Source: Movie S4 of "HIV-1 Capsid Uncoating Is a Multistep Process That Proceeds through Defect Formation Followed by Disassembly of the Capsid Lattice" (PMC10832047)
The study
The authors label the HIV-1 capsid protein directly with a small dye (CA*, click-labelled with SiR-tetrazine) and trap a fluid-phase fluorescent protein (iYFP) inside the viral core, then follow single cores in living cells. iYFP reports whether the capsid shell is closed; CA* reports capsid protein itself.

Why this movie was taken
It is the example of a double-labelled core in the nucleus. The cell is a GHOST(3) cell (human osteosarcoma line) expressing SNAP-Lamin B1, which marks the nuclear envelope, infected with VSV-G pseudotyped CA*:Gag-iYFP virus; aphidicolin blocks division. Blue outlines the nucleus (lamin). Green is probably iYFP and red CA*, but the text does not state the colours. Single panel, confocal; a red arrowhead is drawn on it. Cells move, and the authors describe re-centring them, so black borders may be from processing. About 3 min per frame; printed clock 02:00 to 06:32, apparently hours:minutes, probably after infection. Scale bar 5 µm.

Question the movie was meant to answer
What happens to each of the two markers of a core in the nucleus over time, and when?

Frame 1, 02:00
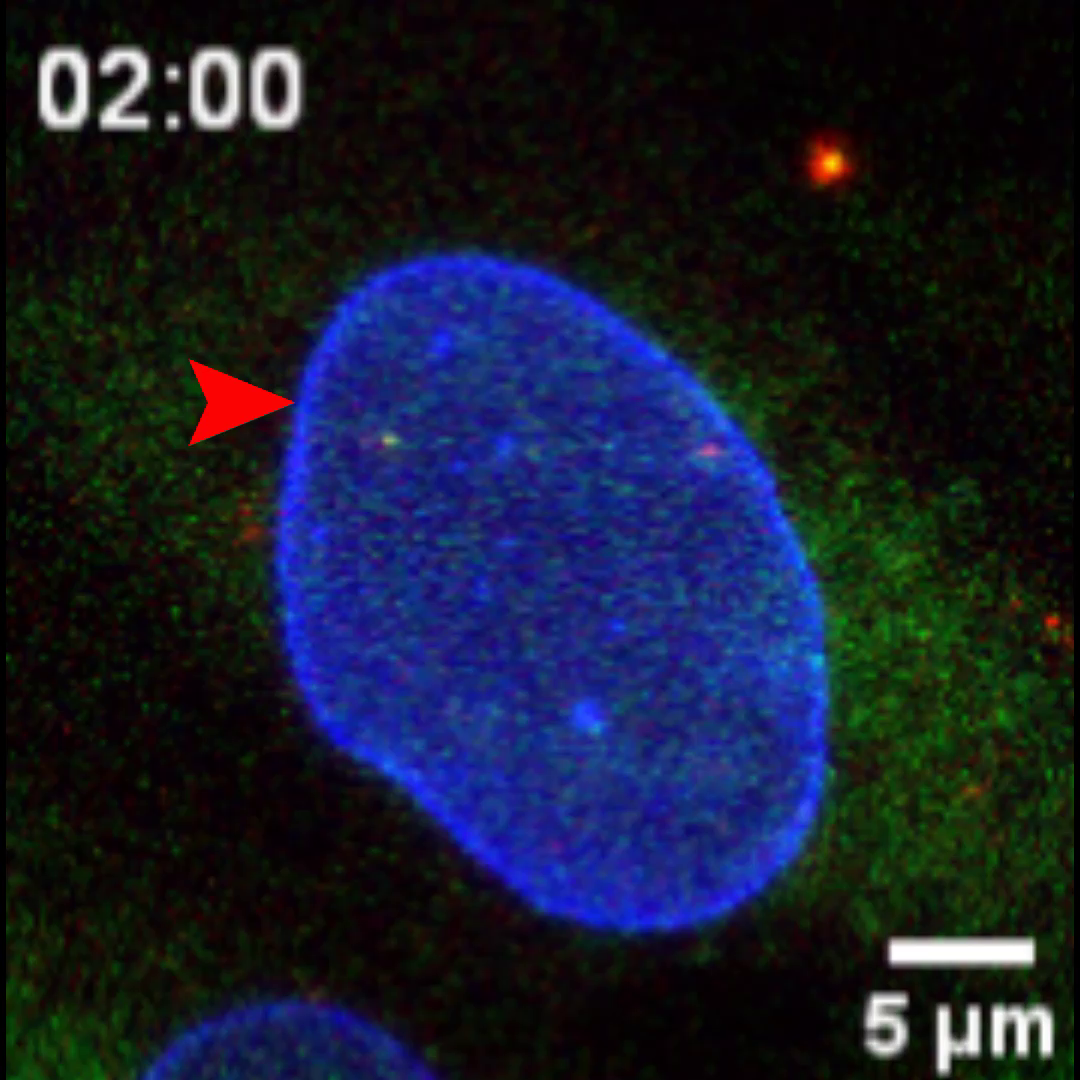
An HIV-1 core, a closed shell of roughly 1,500 capsid proteins around the viral RNA and enzymes, appears to be already inside this nucleus two hours into the clock. A punctum carrying both CA* and iYFP lies about 3 µm inside the lamin B1 rim, near the arrowhead. If it is the core of interest, capsid protein is present and the shell is still closed enough to hold its fluid marker, though a single confocal view cannot fully exclude a core just above or below the nucleus. The markers are told apart from the authors' companion movies, where the capsid-only cores and a captioned "iYFP loss" show which signal is which.

In other work, cores cross nuclear pores by binding FG-nucleoporins, move inward with CPSF6, and finish reverse transcription and uncoat in the nucleus. Aphidicolin keeps the cell from dividing, so the intact envelope leaves the pores as the expected way in.

The experiment separates two steps: a first breach should release iYFP, whereas CA* should fall only as capsid subunits leave the lattice.

A second punctum over the nucleus, near the opposite envelope, shows mainly iYFP. That is the reverse of an opened core, so it is more likely a particle with little labelled capsid, perhaps above or below. The far brighter double-labelled particle outside the nucleus is probably an unfused virion or a cluster in an endosome, where the viral membrane also retains iYFP.

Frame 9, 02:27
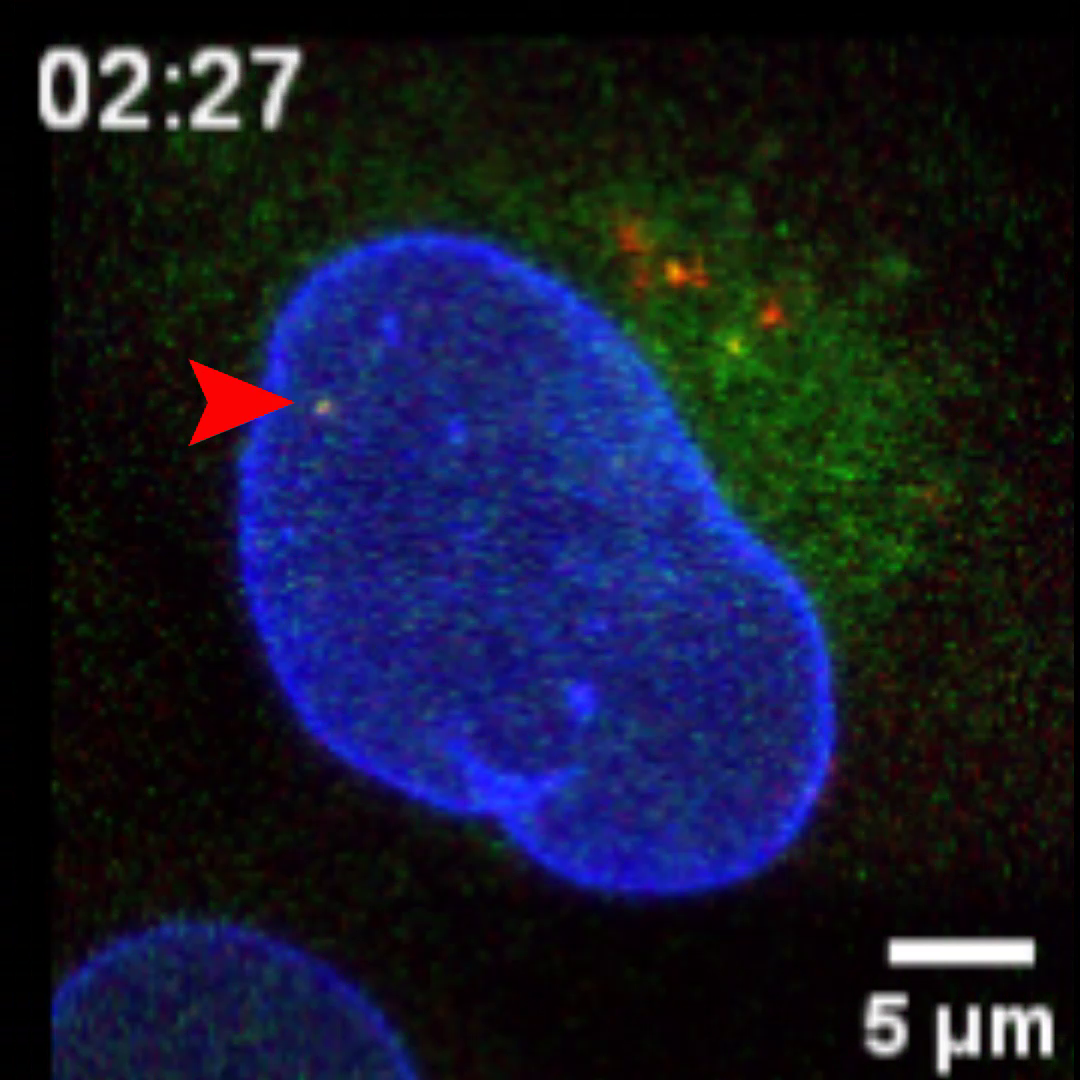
The core keeps both markers over these 27 minutes, so its capsid shell has probably stayed closed inside the nucleus. CA* and iYFP remain together in one punctum, and their balance only flickers between frames. The core drifts slowly outward: it shifts by about 1 µm relative to the two nearest internal lamin B1 foci and ends nearly 2 µm farther from the distant one, while the nucleus itself lengthens by up to 2 µm and folds. Much of that drift may be stretching of the material around it. Such confinement supports a nuclear location and would fit a core held by chromatin or by CPSF6-rich speckles, though neither is labelled here.

The iYFP-only punctum over the nucleus is probably not nuclear: within minutes, similar puncta appear several micrometres apart and vanish, so they are more likely particles passing above or below.

Outside, the bright double-labelled particle approaches the envelope by about 02:13, and several puncta later gather beside the nucleus. Endosomes carried inward along microtubules by dynein would probably produce this, but the puncta cannot be individually tracked.

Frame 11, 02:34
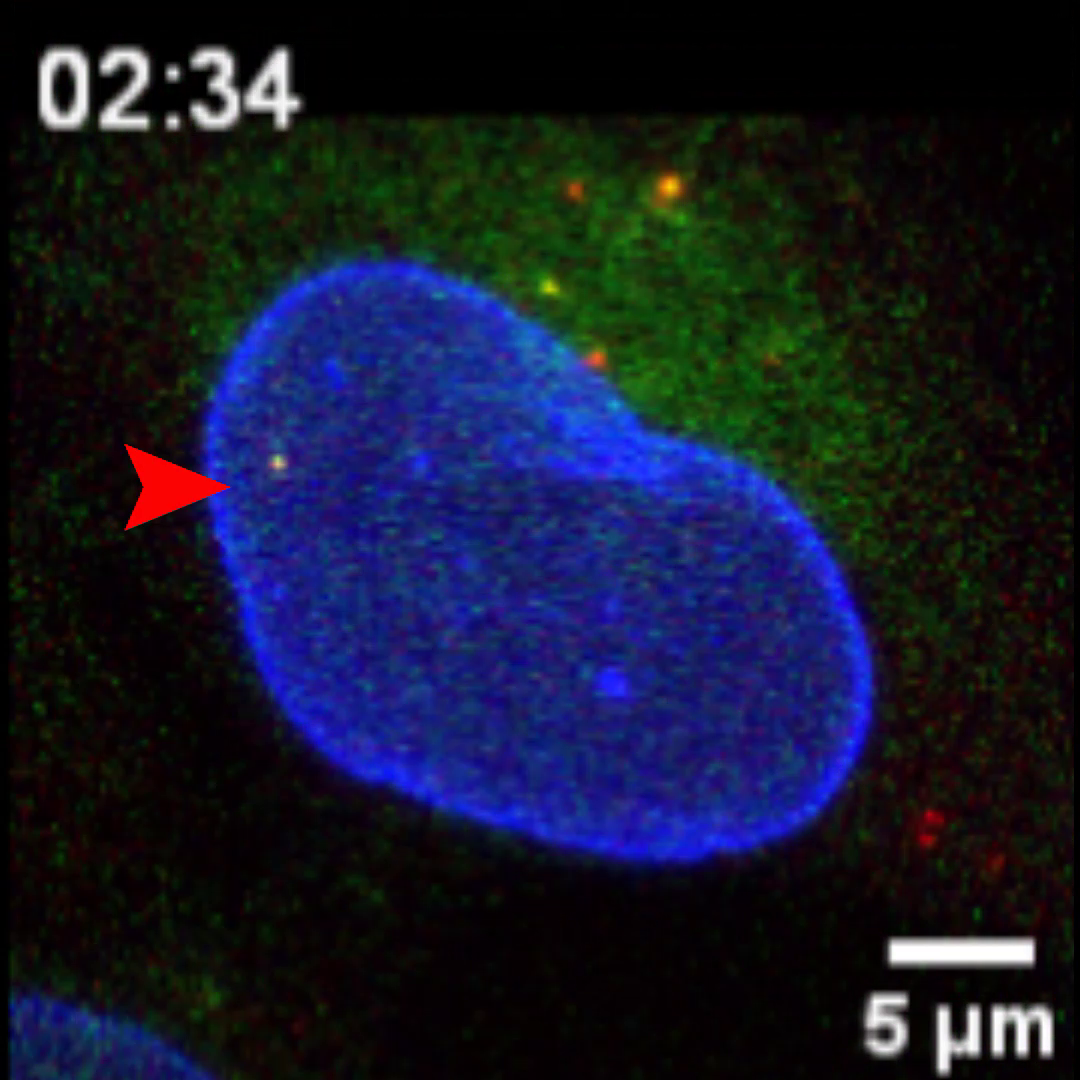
The core still holds both CA* and iYFP, so nothing here indicates a breach of its shell. Both signals dim together at 02:30 and are strong again by 02:34. A ruptured core could not refill with iYFP, and a breach should spare CA*, so that shared dip was probably focus or noise.

The nucleus gives a better test of confinement in this interval: its internal lamin B1 foci turn by roughly 15°, and the core turns with them, keeping its place to within about half a micrometre and staying about 2 µm from the nearest rim. This favours a core embedded in nuclear material, although one bound to a pore on the upper or lower envelope would also be carried along.

The envelope remains flexible. The fold on one side flattens by 02:30, while the side facing the particle-rich cytoplasm indents. Cytoskeletal forces, perhaps from around the centrosome, probably drive this, but neither is labelled.

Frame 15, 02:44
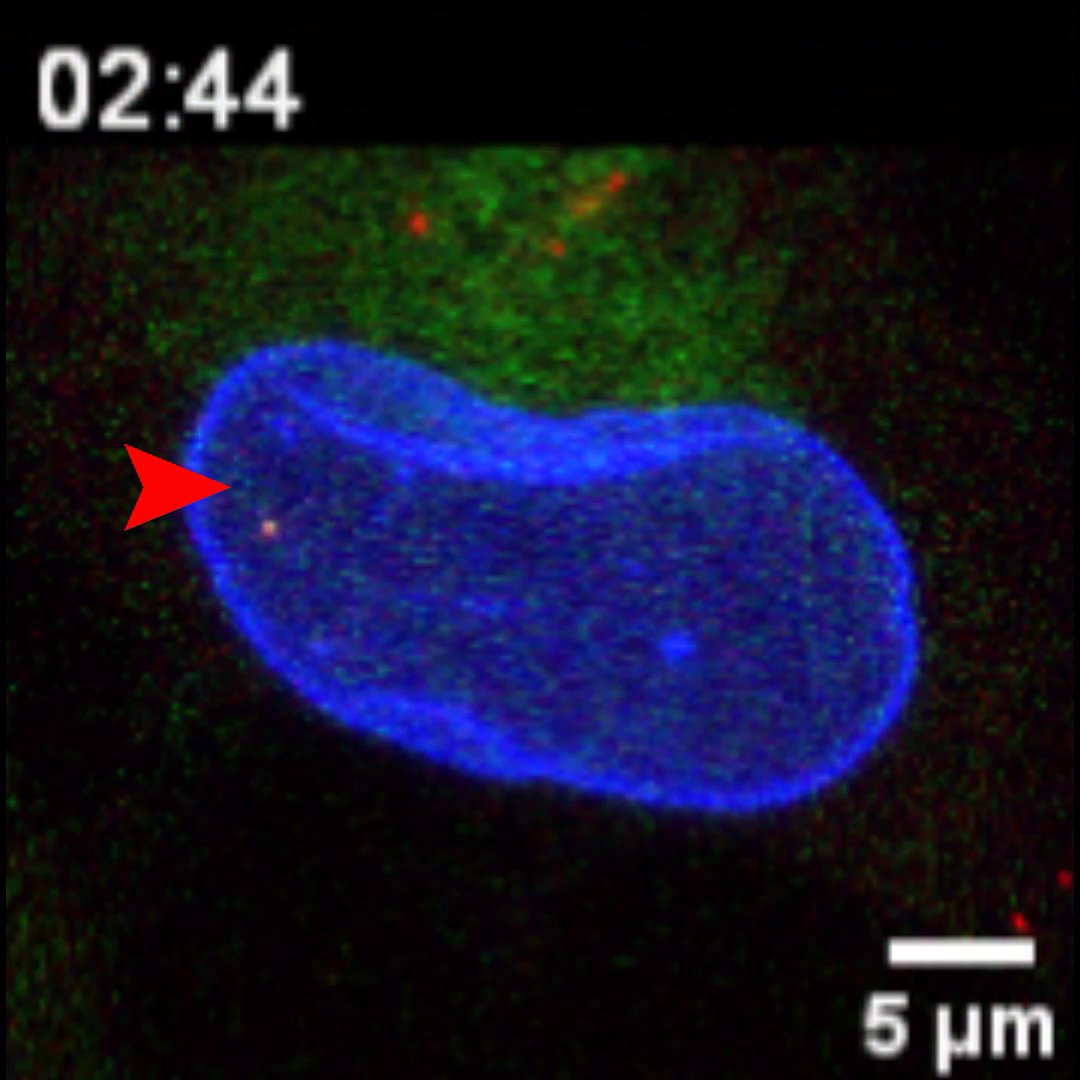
The core stays anchored while the nucleus turns and deforms around it. The internal lamin B1 foci rotate by about 20°, and the core rotates with them, ending within about 0.3 µm of its starting distance from the two nearest foci. The far focus moves nearly 1 µm farther away, so the nucleus is stretching lengthwise while the core holds its local position. This strengthens the case for tethering to nuclear material, though attachment to the envelope above or below remains possible.

Both markers are clear at 02:37 and 02:40, so the shell was probably still closed then. At 02:44 the balance shifts toward iYFP, with CA* about a quarter lower. A breach would do the opposite, so the fluid content is still sealed in. Lost capsid subunits could lower CA*, but one weak reading of a small spot is more likely noise or focus.

The indentation deepens steadily, making the nucleus kidney-shaped. Its broad lamin B1 band suggests a sloping envelope, and a second fold appears opposite by 02:44. Pushing by cytoskeleton or crowded organelles probably causes this.

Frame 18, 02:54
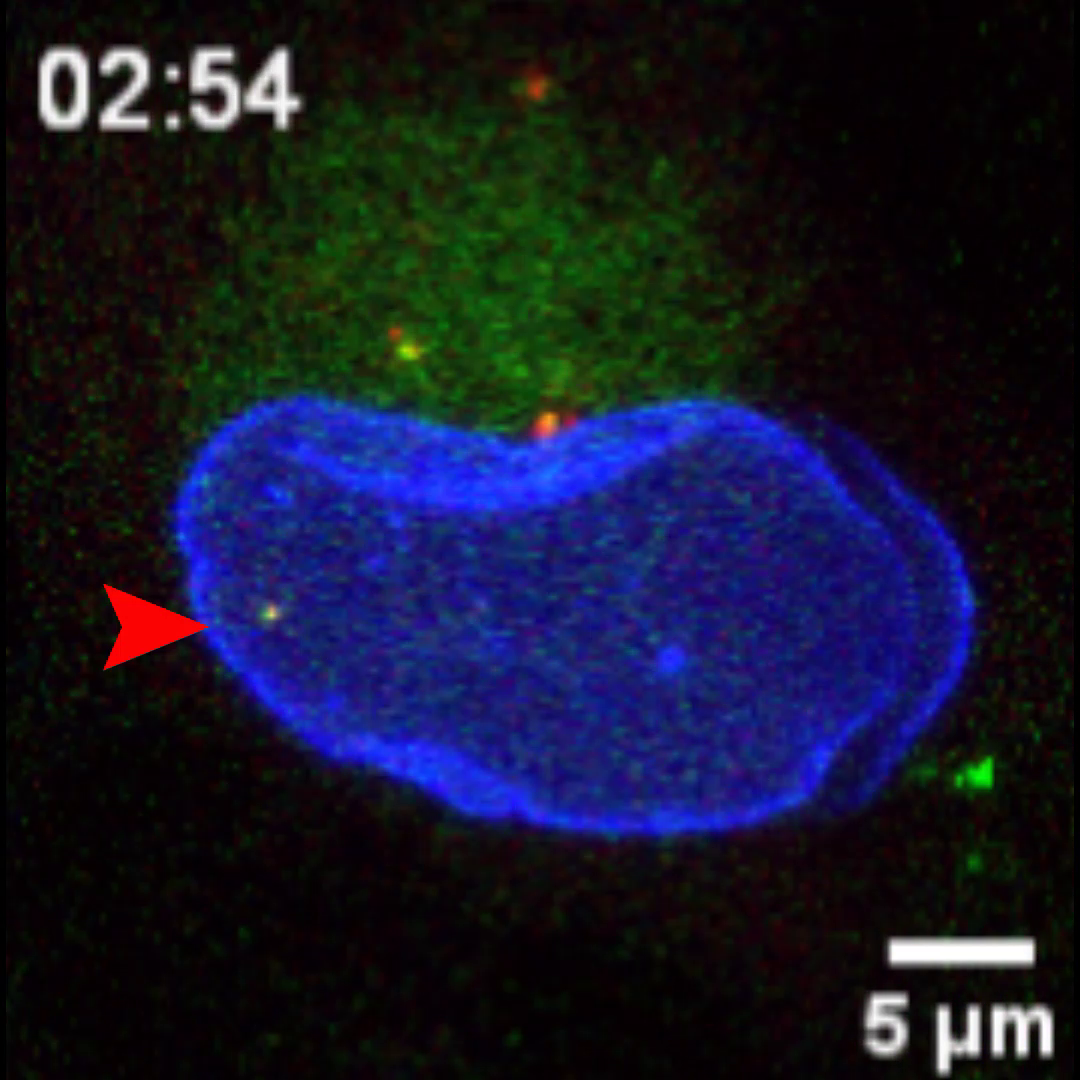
The core still has a closed shell: iYFP remains strong in it at every time point, and by 02:54 CA* is at least as strong as iYFP again. The low CA* reading at 02:44 was therefore a flicker, not subunits leaving. Both markers share one punctum throughout.

The nucleus turns by a further 6 to 8° and carries the core with it. The core shifts about 0.7 µm relative to its nearest lamin B1 foci, yet stays roughly 2 µm inside the rim, which fits a loose tether or local stretching of the nuclear material.

The nucleus's far end gains a second lamin B1 contour, faint at 02:51 and distinct by 02:54. It may be bulging at another height, or moving between combined optical sections.

An iYFP-only punctum over the nucleus at 02:51 is gone by 02:54, again suggesting a particle passing above or below. Outside, a double-labelled particle sits against the indented envelope, but nothing shows it entering.

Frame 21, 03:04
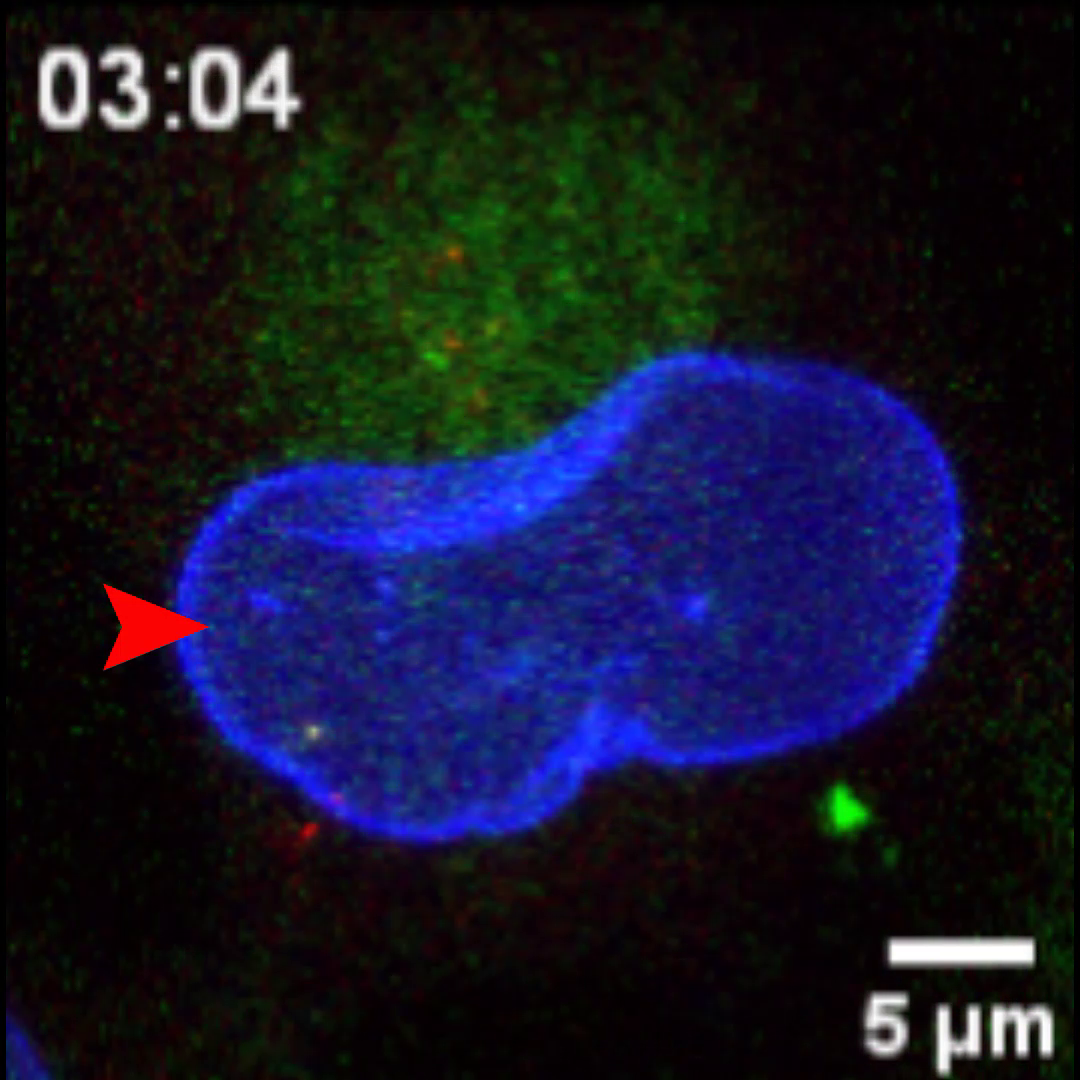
The core keeps its shell closed through the largest nuclear distortion so far: CA* and iYFP share one punctum at every time point, slightly fainter at 03:04 but within earlier flicker.

The nucleus turns slowly until 03:01, then swings about 15° in the last three minutes. The core turns with it, staying roughly 14 µm from the far lamin B1 focus and 1.5 to 2 µm inside the rim. It drifts about 0.9 µm from the nearest focus, which fits a deformable anchorage, probably chromatin or a speckle.

The envelope fold opposite the indentation flattens at 03:01, then deepens into a cleft, making a two-lobed nucleus. Lamin B1 stays continuous, so this is probably cytoskeletal squeezing rather than division. The second contour at the far end is gone by 03:01, favouring a passing bulge or movement during imaging.

iYFP-only puncta appear at different places along the envelope in each frame. The last lies near the core, but the core has lost none of its own iYFP, so nothing shows it came from there.

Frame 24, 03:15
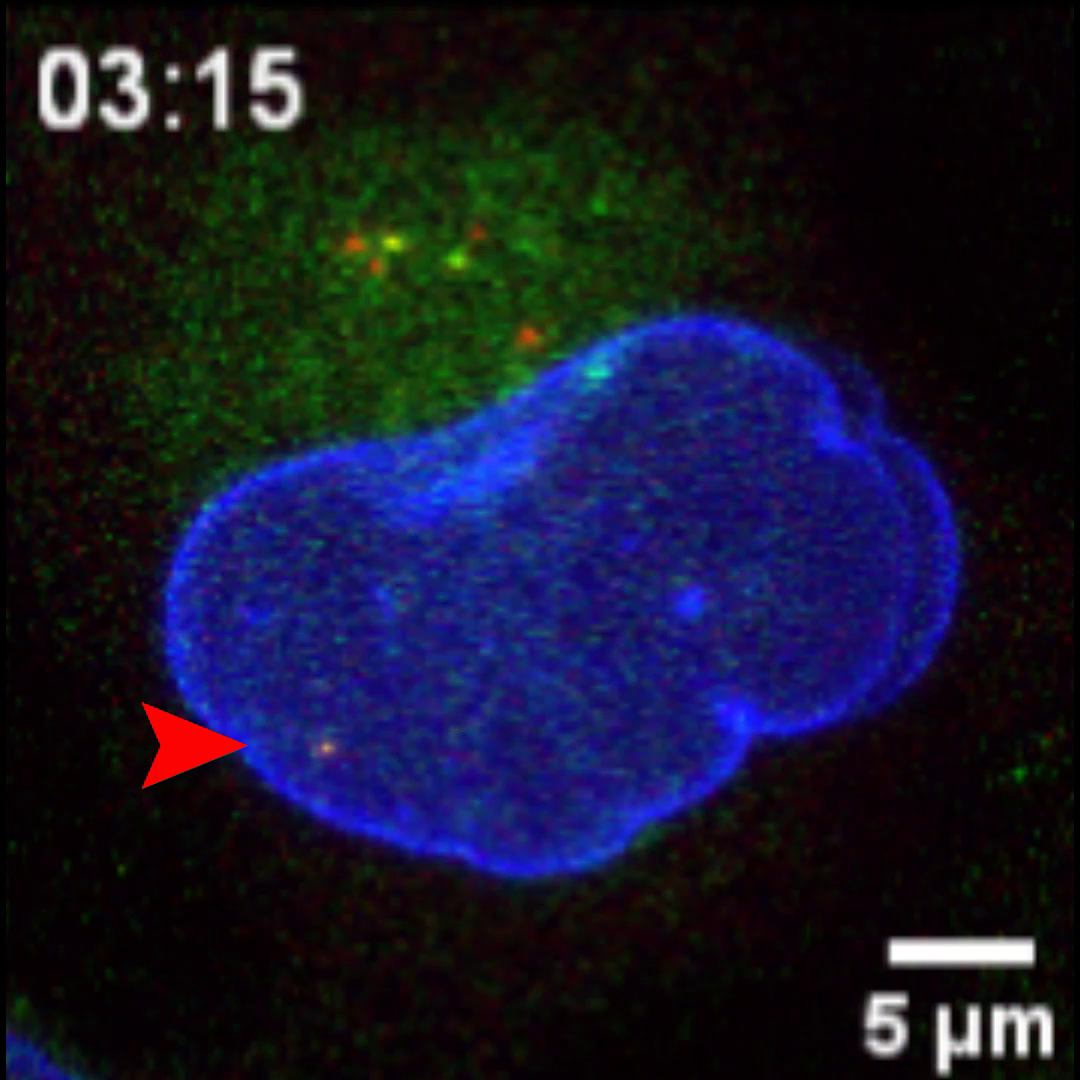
The core still keeps both markers, so its shell has probably not been breached, and the arrowhead now sits level with this punctum, supporting it as the core of interest. The balance leans toward iYFP at 03:11 and 03:15, the reverse of what a breach would give; CA* stays clear and within its earlier flicker, so the lattice shows no loss either.

The nucleus rocks about 5° one way, then back. The core stays 1.5 to 2 µm inside the rim and within about 0.7 µm of its place among the nearest lamin B1 foci, consistent with tethering.

The cleft deepens at 03:08, opens by 03:11, and a sharper notch lies nearer the far lobe at 03:15, so the forces shaping the envelope probably keep shifting. The far end's second contour returns and persists, so a recurrent bulge at another height is more likely than a single passing one.

Puncta overlapping the nucleus or its envelope vanish between frames, giving no evidence of another entry.

